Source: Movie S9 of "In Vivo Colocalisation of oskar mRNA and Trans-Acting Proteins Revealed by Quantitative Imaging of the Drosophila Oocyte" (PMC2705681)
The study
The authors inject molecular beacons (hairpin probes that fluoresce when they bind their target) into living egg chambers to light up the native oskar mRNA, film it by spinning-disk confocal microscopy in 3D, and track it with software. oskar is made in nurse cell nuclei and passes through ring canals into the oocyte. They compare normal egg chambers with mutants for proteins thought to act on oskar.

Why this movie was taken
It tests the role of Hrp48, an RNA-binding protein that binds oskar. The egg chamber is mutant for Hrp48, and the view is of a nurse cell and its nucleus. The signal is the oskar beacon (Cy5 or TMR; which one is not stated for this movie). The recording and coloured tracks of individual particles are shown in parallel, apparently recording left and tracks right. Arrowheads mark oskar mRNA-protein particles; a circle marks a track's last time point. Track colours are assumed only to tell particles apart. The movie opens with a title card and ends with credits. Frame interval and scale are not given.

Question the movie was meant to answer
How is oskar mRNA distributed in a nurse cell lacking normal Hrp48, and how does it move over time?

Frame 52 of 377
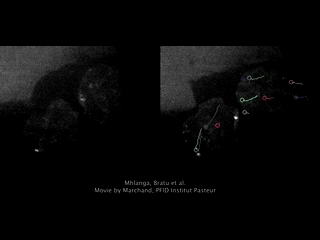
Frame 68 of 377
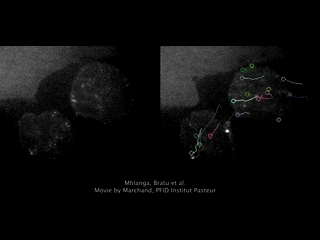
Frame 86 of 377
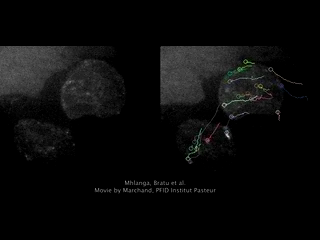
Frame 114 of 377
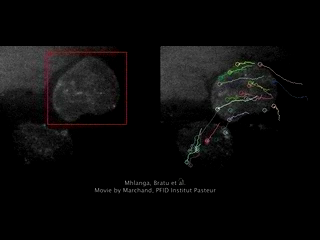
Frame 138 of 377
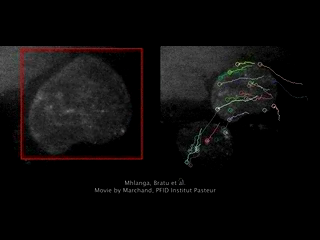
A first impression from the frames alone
One nurse cell nucleus rolls and shifts, unevenly, while its neighbour does not follow. Seen: tracks at the top move furthest toward the hazy cell, haze-facing ones sink, opposite ones climb and basal ones lag. My notes estimate 35-40 degrees in all, fastest around frames 68-86, with pauses later. The lower nucleus mostly shifts early and then nearly stops, so stage drift alone cannot explain it. Inference: local cytoskeletal force, cytoplasmic flow or a response to injection could turn one nucleus. The background does not mention nuclear rotation, and it accounts for most of the apparent mRNP motion in the tracks. Any link to Hrp48 is untested.

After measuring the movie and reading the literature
One nurse cell nucleus turns, its neighbour barely
In one fly egg chamber lacking normal Hrp48, one of two large nurse cell nuclei turns by about 40 degrees and slides toward a neighbouring cell while the other hardly turns, so many of the drawn particle tracks follow the nucleus rather than travelling RNA.

The decisive test, registering the 3D stack, could not be run, so everything here is in-plane and comes from one chamber. Within that limit, the first reader was right: one of the two nuclei turns and the other hardly does. Following the texture of the upper nucleus gives a counter-clockwise turn of 39-46 degrees over frames 60-356, depending on aperture and step size, with a shift of about 32 pixels. The method recovers known test rotations to within 0.3 degrees, and turning frames back by the measured angle roughly realigns the spots. Five tracked particles fit 37 degrees, but leave a 6-pixel residual, so a flat rigid turn is not the full story. About 18 degrees occur in frames 64-88, little at 260-308, then 8 more. Frames 109-232 are mostly frozen for labels.

The lower nucleus moves down early, slows, and turns 5-11 degrees the other way. That rules out drift or in-plane rotation of the whole chamber as the main cause. Both nuclei change section, so there is also out-of-plane movement, and a 3D roll of the local cell group is not fully excluded.

Some measurements go against a nucleus turning alone. The line between the nuclei turns about 20 degrees the same way, and the bright cell's border moves. A small window on nearby cytoplasmic clumps drifts 6-16 degrees the same way, though its contents change and its position stays within about 5 pixels. One of five local patches in frames 68-80 moved the wrong way at low correlation. I therefore read the turn as part of a local rearrangement. What drives it, and whether Hrp48 matters, are untested.

No wild-type movie clearly repeats it. In S4 one of three nuclei gives an apparent 40 degrees, but that registration is poor; the others give 7 and about 12. In S1 the angle stays within about 9 degrees with little texture.

The paper covers the main consequence: it says nurse cell nuclei move naturally and subtracts that motion before measuring diffusion. Figure 5C shows the same nucleus moving, without comment on turning. The tracks drawn in Movie S9 follow the nucleus and should not be read as RNA transport.

The nearest opened paper is the source itself; what remains is the name, size, timing and neighbour contrast. Searches found actin-cable positioning (PMC12915960) and dynein-driven flow (PMC8896832), but no single nurse cell nucleus turning. PMC3791400 could not be opened. This is a modest new case of nuclei turning, most useful as a caution about tracks.

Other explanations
1. Stage drift or in-plane rotation of the whole chamber. Against: the lower nucleus turns 5-11 deg the other way and clump positions stay within about 5 px. For, weakly: clump window drifts 6-16 deg the same way. About 0.03.
2. Fixed section through a stationary lobed nucleus, or focus drift. For: both nuclei appear gradually, change outline, and the notch deepens; planar fit leaves 6.2 px. Against: the same spots are carried round and the derotated frames line up. As sole cause about 0.05; as contributor about 0.9.
3. 3D roll of the chamber or local cell group. For: two-nucleus axis turns about 20 deg; cell border and sections shift. Against: it should turn the lower nucleus the same way. As main cause about 0.12; not excluded without the z-stack.
4. Injection, oil or tissue-deformation response. A cause of the turn, not an alternative. For: fastest early; border moves. No uninjected chamber to compare, so untestable; no number can be justified.
5. Nuclear deformation. For: bean shape develops. Against: good rigid fits. Contributes, not sufficient.

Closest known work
Nearest opened: PMC2705681 (source; same movie). Same: reports and subtracts nurse cell nuclear motion, and Fig 5C shows it. Left as new: naming it rotation, its in-plane size and timing, and the contrast with one neighbour.
PMC12915960 (opened, passages searched): actin cables position nurse cell nuclei for dumping, a later stage; passages found do not describe rotation.
PMC3791400 (Huelsmann et al. 2013, cited there; actin cables position nurse cell nuclei): could not be opened, so whether it already reports turning is unknown.
PMC8896832 (opened, passages searched): cortical dynein moves microtubules and cytoplasm in nurse cells, a possible force; no nuclear rotation in passages found.
PMC11829772 (opened): whole egg chamber rotation within the basement membrane, not one nucleus.
PMC535927 (search opening only): registers away cell movement in 4D tracking.
That interphase nuclei can rotate in other cells is established knowledge, not opened here.

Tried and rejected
Whole-frame rotation (lower nucleus turns the other way). Registration artefact (synthetic rotations recovered). Frames 109-232 as a pause (frozen frames). S4 as a wild-type repeat (poor registration, changing outline). The clump window as an angle control: its 6-16 deg same-direction drift is weak evidence against my reading, but the window is only 9 px in radius and its contents change. Degrees per minute (no clock; time unit of Fig 5C not stated).

